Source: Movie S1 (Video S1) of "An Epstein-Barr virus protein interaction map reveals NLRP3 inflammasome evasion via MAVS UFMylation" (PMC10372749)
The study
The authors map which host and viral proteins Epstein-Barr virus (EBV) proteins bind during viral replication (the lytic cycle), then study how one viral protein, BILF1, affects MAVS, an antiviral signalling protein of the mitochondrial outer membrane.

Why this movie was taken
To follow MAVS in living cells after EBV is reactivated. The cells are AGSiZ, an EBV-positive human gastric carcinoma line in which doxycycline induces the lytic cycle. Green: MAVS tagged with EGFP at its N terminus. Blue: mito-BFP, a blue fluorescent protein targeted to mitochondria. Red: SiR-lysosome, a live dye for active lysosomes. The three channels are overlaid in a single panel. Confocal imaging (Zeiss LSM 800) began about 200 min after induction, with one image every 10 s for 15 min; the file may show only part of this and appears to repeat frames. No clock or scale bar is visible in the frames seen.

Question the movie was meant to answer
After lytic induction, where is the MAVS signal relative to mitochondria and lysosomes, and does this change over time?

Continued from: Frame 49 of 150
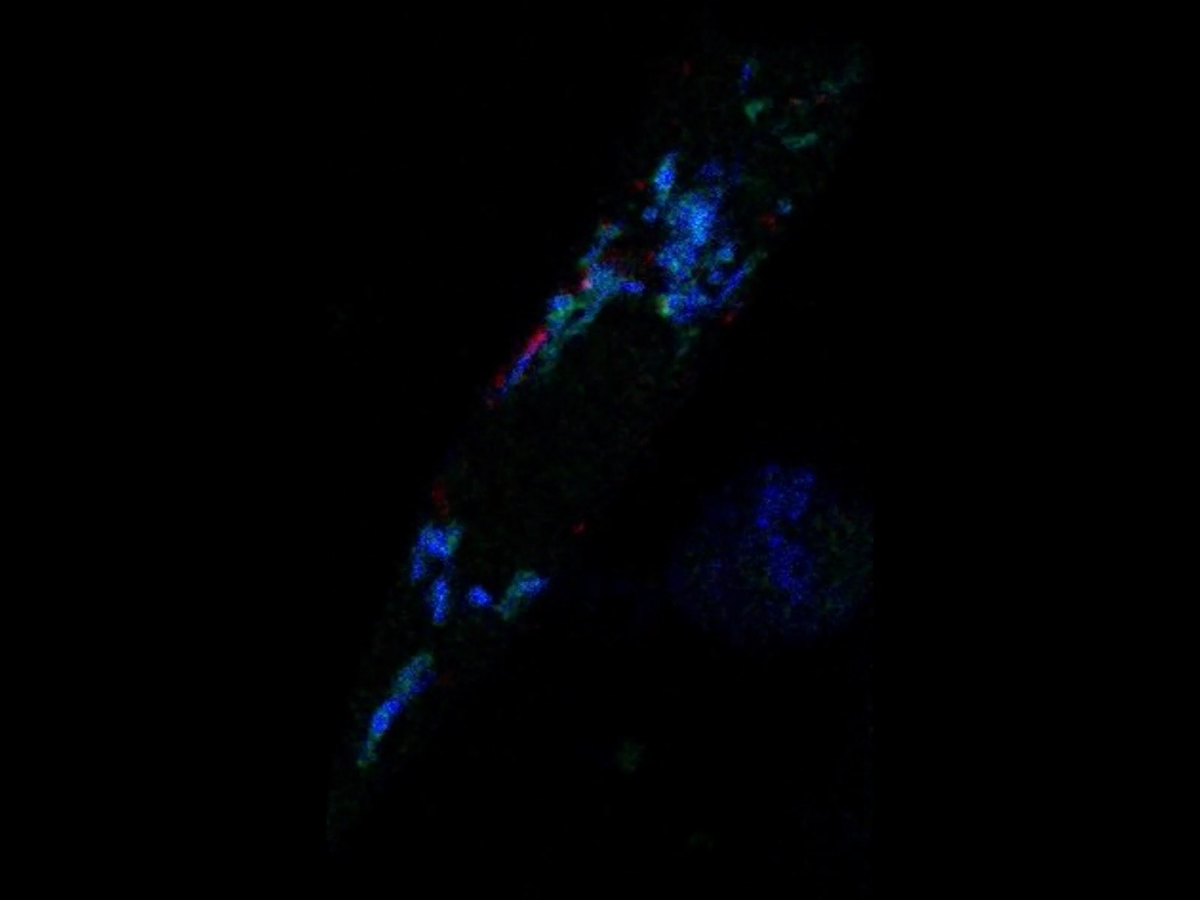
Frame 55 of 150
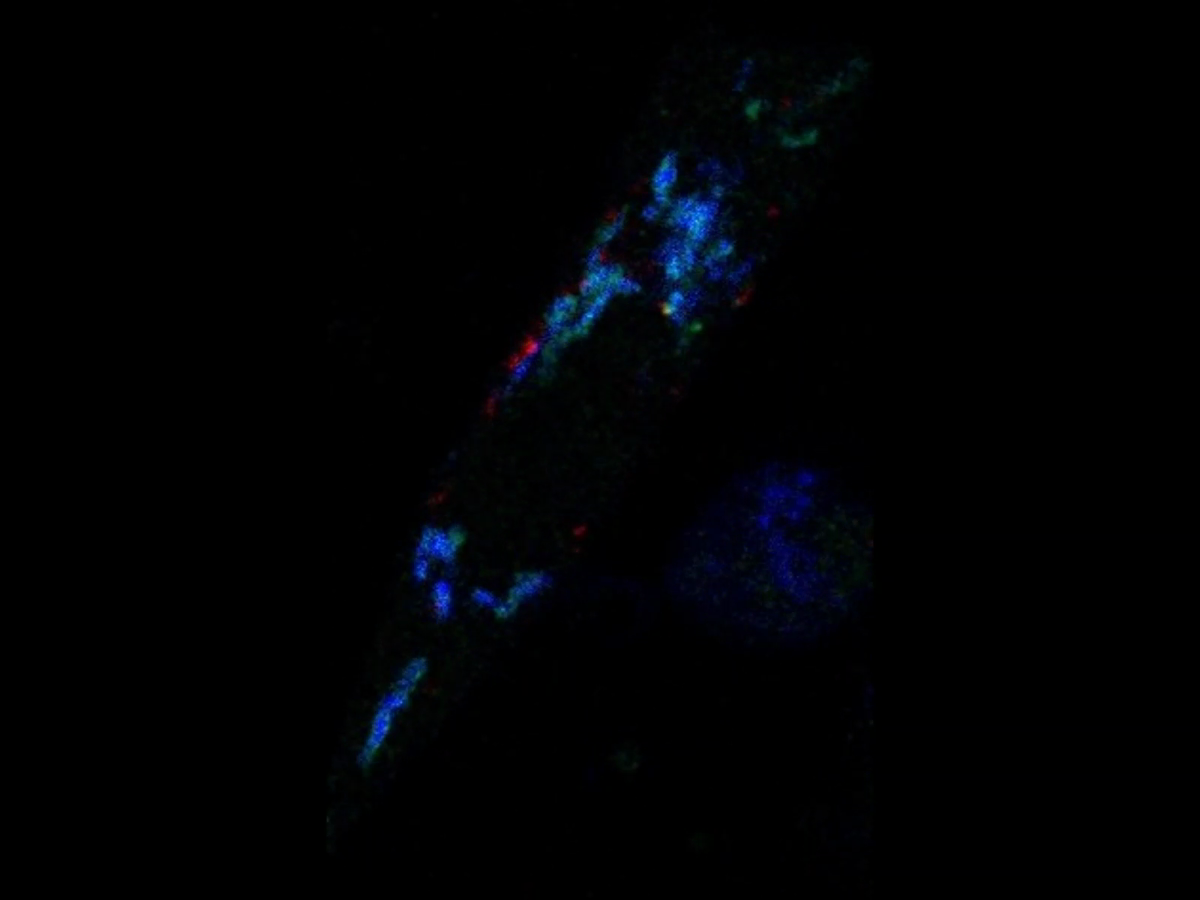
A MAVS–lysosome overlap has now persisted over two successive images. The MAVS-rich knob at the large cluster's lower edge still mixes both signals, with the lysosome signal about twice as strong as before while MAVS in the knob is undiminished. This fits a sustained contact or the start of local MAVS uptake, but the knob is attached to the cluster and near the resolution limit, and shows neither engulfment nor loss of MAVS. Just below it, the compact MAVS-rich, mito-BFP-poor spot is distinct again after being faint in the last view. A spot lay in almost this place before the focal shift, so this is probably the same fragment rather than a new one, and it carries no clear lysosome.

The other contacts weaken. The elongated marginal lysosome has shortened and now lies mostly beside the mito-BFP strand, touching it at one end, so passing contact or stacking explains the earlier overlap better than mitophagy. The mixed spot on the branching mass has largely faded.

In the opposite cluster, a rounded mitochondrion has stretched toward its MAVS-rich neighbour, perhaps touching it, though fusion is unproven. Most MAVS remains mitochondrial.

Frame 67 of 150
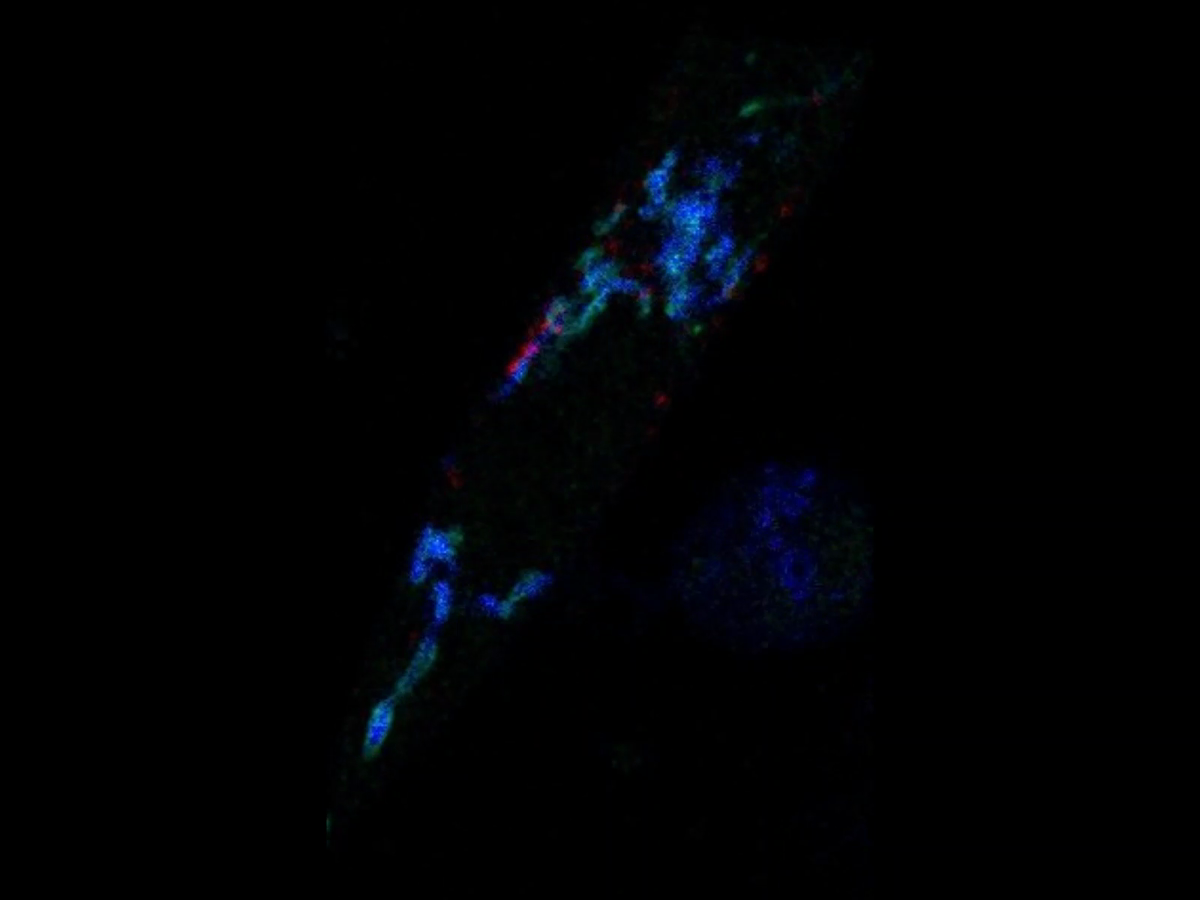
The persistent MAVS–lysosome candidate has come apart: at the large cluster's lower edge, the lysosome first moved aside and then left. The MAVS-rich knob it had touched dimmed by about a third but is still there, favouring contact over wholesale uptake, though removal of some MAVS or a change of focus could explain the dimming. The compact MAVS-rich spot below it remains without clear lysosome signal; its persistence favours a discrete fragment over a passing tubule. Elsewhere, lysosomal signal again stretches along the marginal mito-BFP strand and partly overlaps it, so this pair keeps re-engaging, but MAVS is sparse there.

Mitochondria are also stretching. In the tapered process, mito-BFP is concentrated in an outer swelling, joined by a narrow, MAVS-lined neck to an inner segment that now reaches the opposite cluster, through end-to-end contact or fusion. At the far end, a tapered MAVS-rich body trails a thin tubule toward a lysosome, again with little mito-BFP.

A strand has separated from the branching mass, with lysosomal signal nearby. Lysosome contacts can mark fission sites in other cells (PMC8429648), but the link here may simply have left focus.

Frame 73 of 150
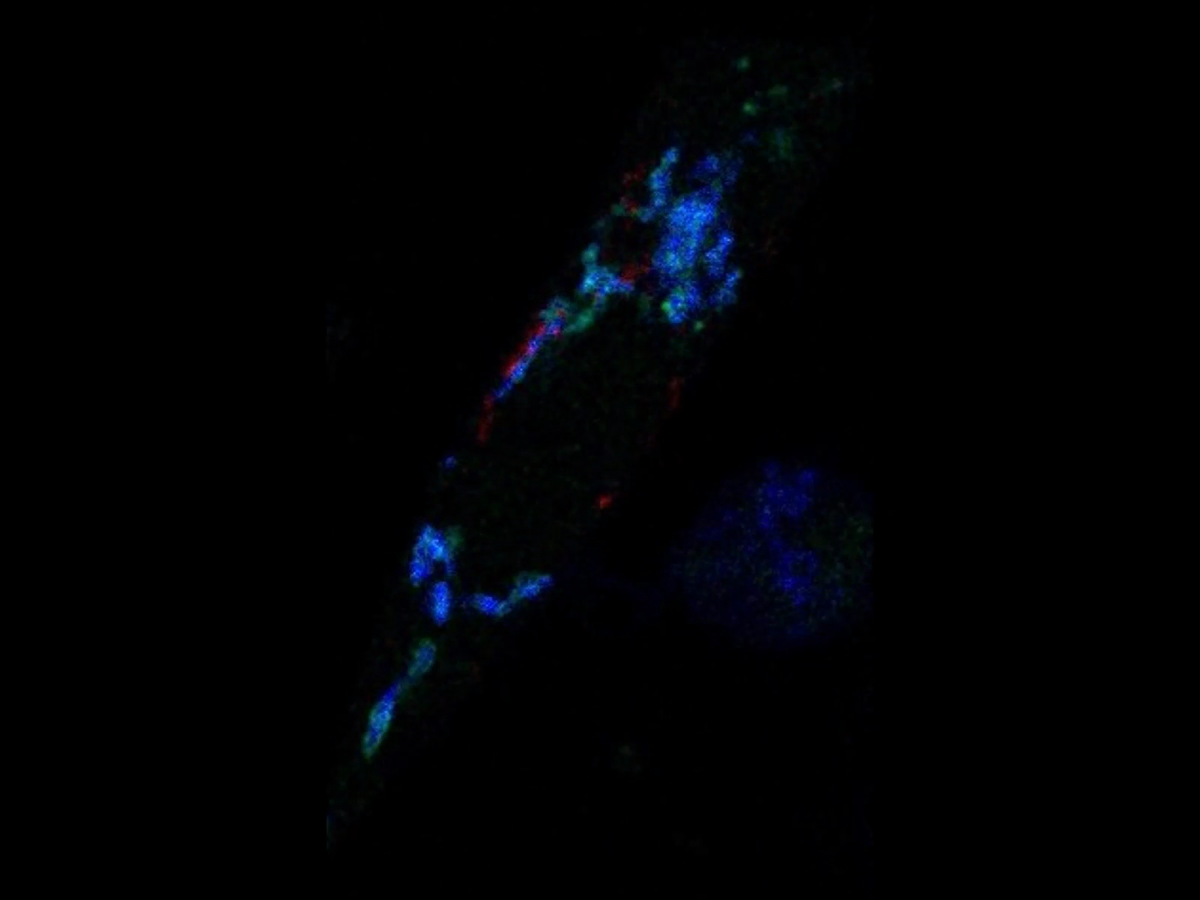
The lysosome contacts of the last views have not cost the cell visible MAVS. The MAVS-rich knob at the large cluster's lower edge, where a lysosome had sat and then left, is bright again with no lysosome on it, close to its level during the contact. This favours a passing contact, with the brief dimming due to movement or focus. The compact spot just below also persists without a lysosome.

At the cell margin, the lysosome keeps its contact with the mito-BFP strand without visibly consuming it. The strand now runs longer and straighter, with the lysosomal signal mostly along one side and mixing only near its inner end. A second lysosomal segment continues the line beyond its tip, so both organelles may follow a shared microtubule. This favours sustained apposition over mitophagy, and MAVS remains sparse there.

In the tapered process, the inner segment has parted from the opposite cluster. MAVS and mito-BFP are both missing from the gap, so the earlier meeting was probably end-to-end contact, though brief fusion then fission is possible. mito-BFP now reaches into the narrow neck, suggesting that matrix still passes along the rod. At the far end, the tapered body and its tubule have given way to separate MAVS-rich spots, through fragmentation or loss of focus; none shows clear lysosome signal.

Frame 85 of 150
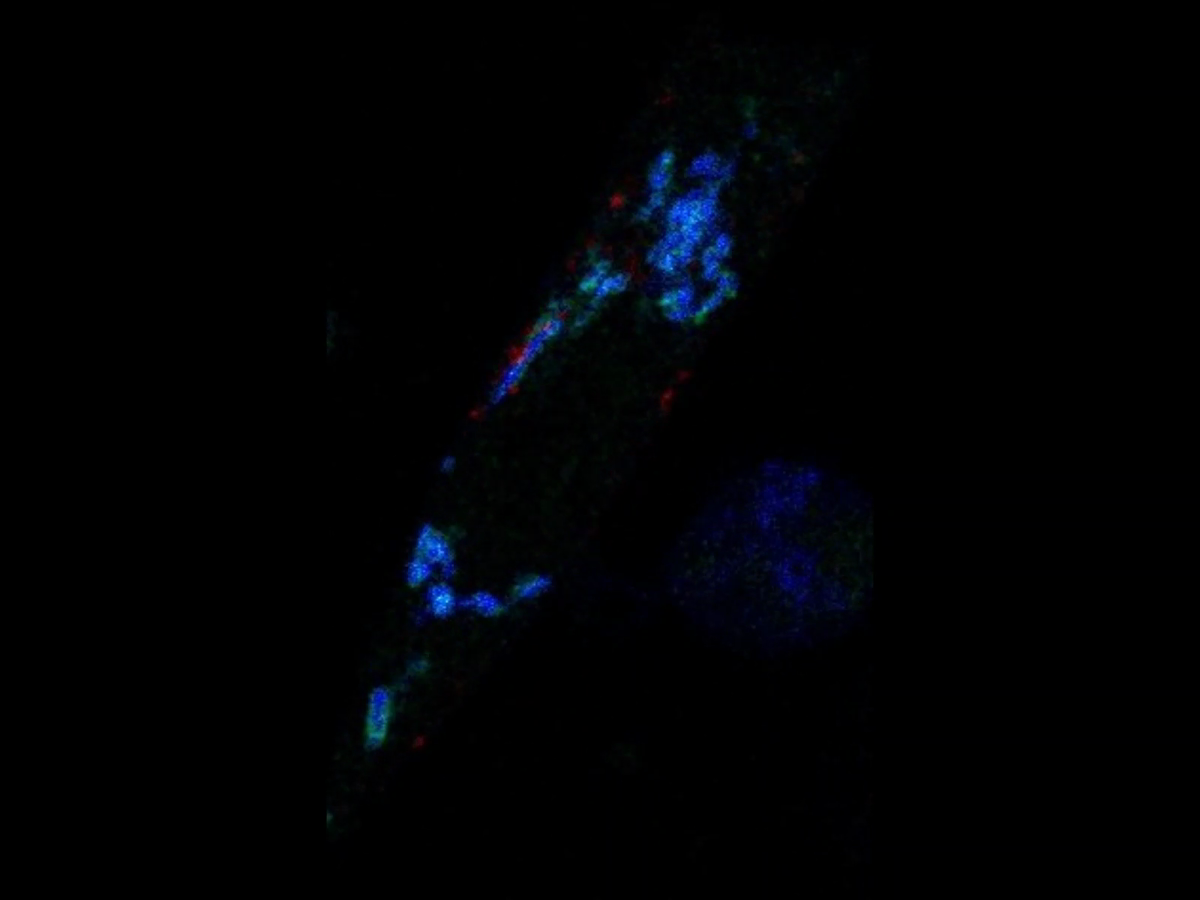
The MAVS-rich spot below the large cluster now seems to belong to mitochondria rather than to a lysosomal route. A mitochondrion on the cluster's far side has extended and curved until its MAVS-rich edge reaches the spot, through docking, fusion or an existing outer-membrane link coming into focus.

Along the cell margin, the elongated lysosomal signal has broken into puncta while the mito-BFP strand stays intact, again favouring apposition over mitophagy. Above the branching mass, a MAVS spot briefly mixed with lysosome signal; a lysosome now lies there almost without MAVS. Separation is simplest, but EGFP dims in acid, so lost overlap cannot by itself exclude delivery, a caution for my earlier readings.

In the tapered process, the mito-BFP-filled neck has gone, leaving a short, MAVS-outlined outer rod and a faint inner remnant, through fission or defocus. In the opposite cluster, rounded mitochondria now form a beaded chain with thin bridges, possibly fused.

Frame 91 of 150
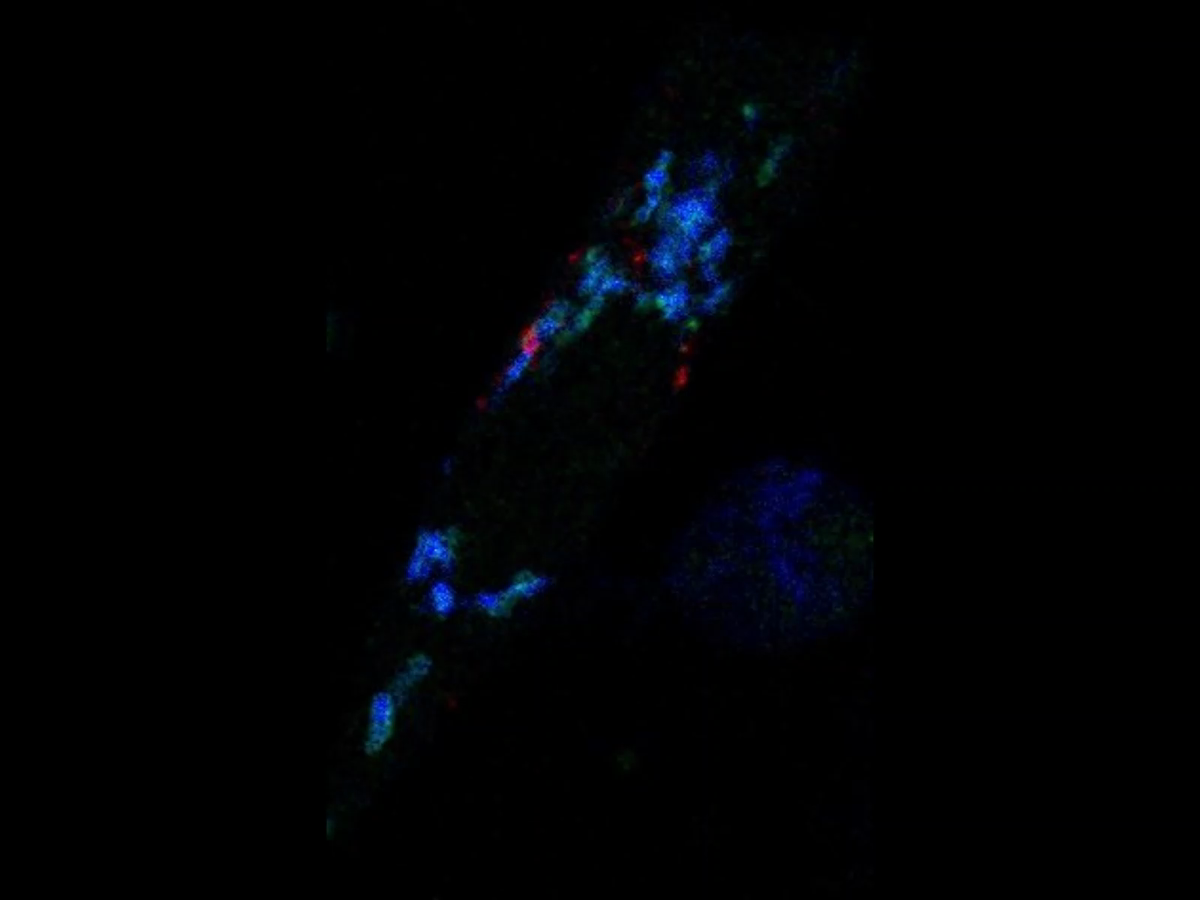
The lysosome on the marginal mitochondrion has tightened its engagement: scattered puncta have given way to one bright lysosomal patch that mixes with mito-BFP midway along the strand. There, mito-BFP dips to about 60% of its level on either side but is not interrupted, between a broader, MAVS-bearing inner part and a thin, MAVS-poor outer part. Lysosome-marked constriction or the start of local mitophagy would fit, but so would a lysosome lying over the strand. Because the patch holds little MAVS, it is not clear evidence of MAVS delivery.

The compact MAVS-rich spot below the large cluster now stands apart again as the mitochondrial edge that reached it has withdrawn, so my earlier assignment of it to mitochondria was too strong. Lysosomes have moved up toward the spot without overlapping it.

In the tapered process, the inner segment has regained MAVS and mito-BFP and nearly meets the outer rod, favouring defocus over fission. The opposite cluster's beaded chain has lost a bridge, through division or parting of touching mitochondria.

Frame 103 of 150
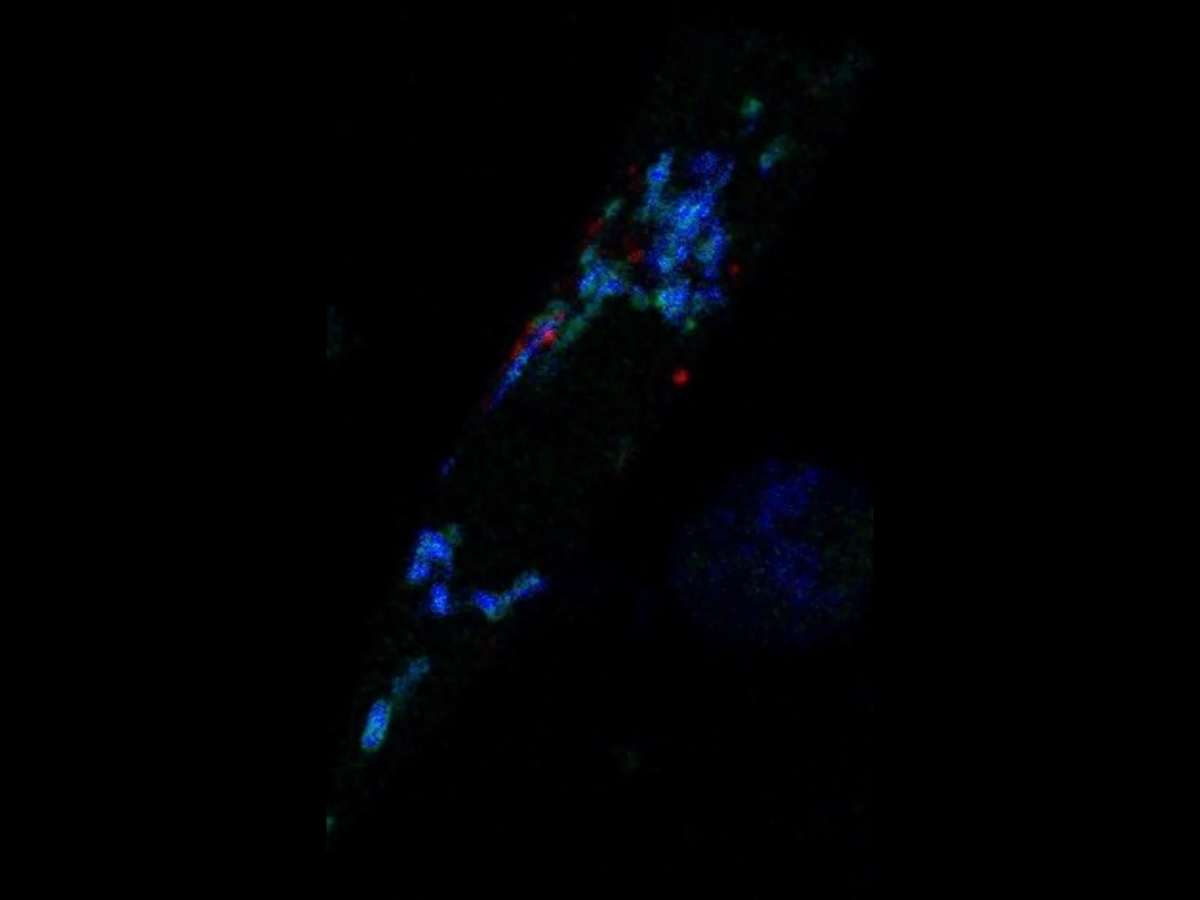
The marginal mitochondrion has come through its tight lysosome contact intact. The single lysosomal patch first spread into lines along both sides of the strand, then became an outer line plus a bright spot near the inner end. mito-BFP still dips a little where the patch lay but runs unbroken, although the lysosome has largely moved off it. Fission or mitophagy under way is therefore unlikely; a lysosome lying over the strand, or a thinner stretch of matrix, would explain the dip. Lysosomes may be sliding along it on shared microtubules; MAVS lies mainly at the strand's inner end, beside the lysosomal signal.

The compact MAVS spot below the large cluster also persists undelivered: the nearest lysosomal puncta have gone, leaving one rounded lysosome well away. Above the branching mass, a short MAVS-rich body has become clearer, with a lysosome between it and the mass but little overlap.

In the tapered process, the rod and inner segment joined faintly, then narrowed again, consistent with a thin link moving in and out of focus. Most MAVS remains mitochondrial.

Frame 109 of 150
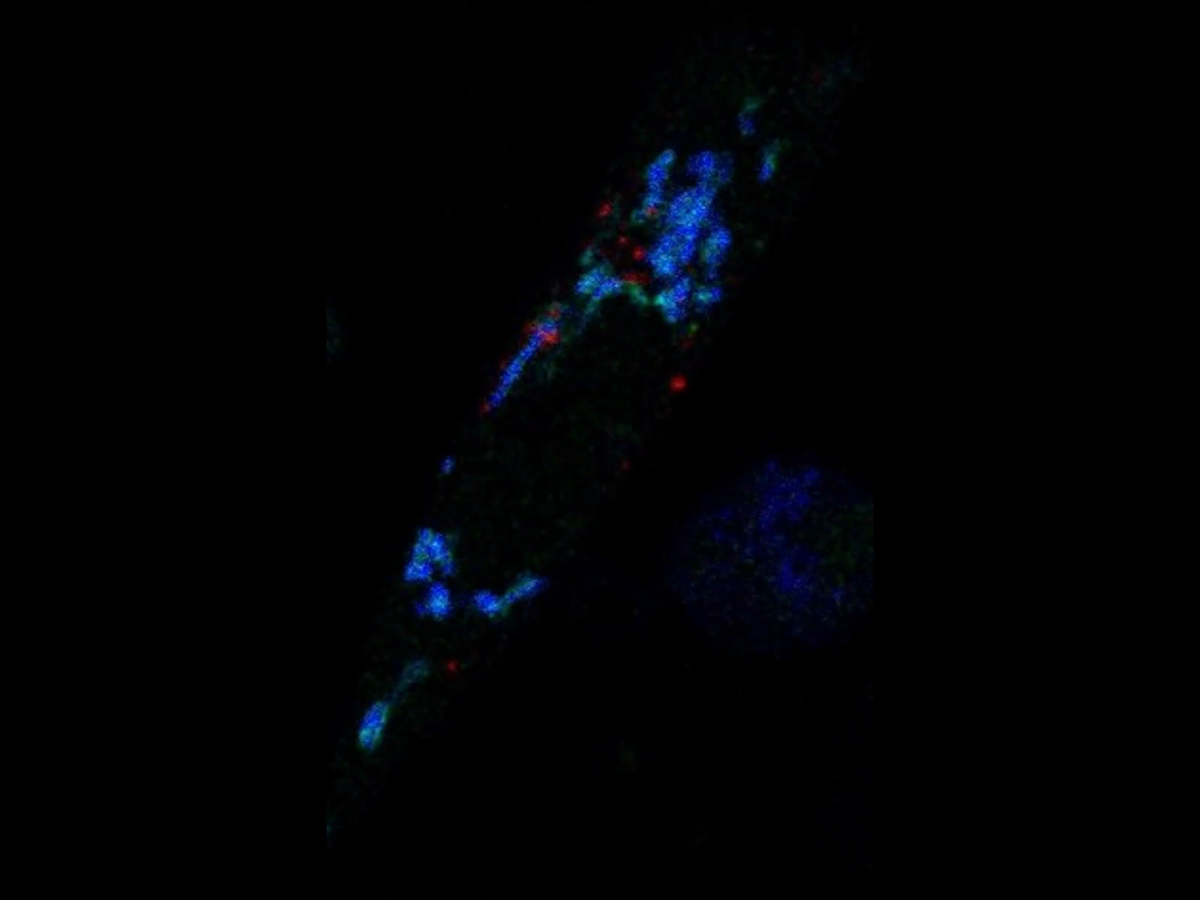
Lysosomes are regrouping around mitochondria, and the compact MAVS spot below the large cluster now has its closest lysosomal contact yet. Faint lysosome signal touches and slightly mixes with it, while the bright rounded lysosome stays apart. The spot's EGFP is still distinct but dimmer, at roughly 70% of its previous level. This could be docking, the start of uptake or a slight change in depth, and earlier contacts of this kind came apart.

Several lysosomes now occupy the gap between the large cluster and the branching mass. One lies along a MAVS-rich, mito-BFP-poor bridge that has become nearly continuous, probably stretched outer membrane or a thin link coming into focus. The short MAVS-rich body above the mass has faded near a lysosome; defocus is as likely as delivery.

The marginal mitochondrion remains intact as lysosomal signal retreats from its side to both ends. At the far end, both MAVS-rich bodies now show clear mito-BFP, so they are more likely small mitochondria than matrix-free vesicles.

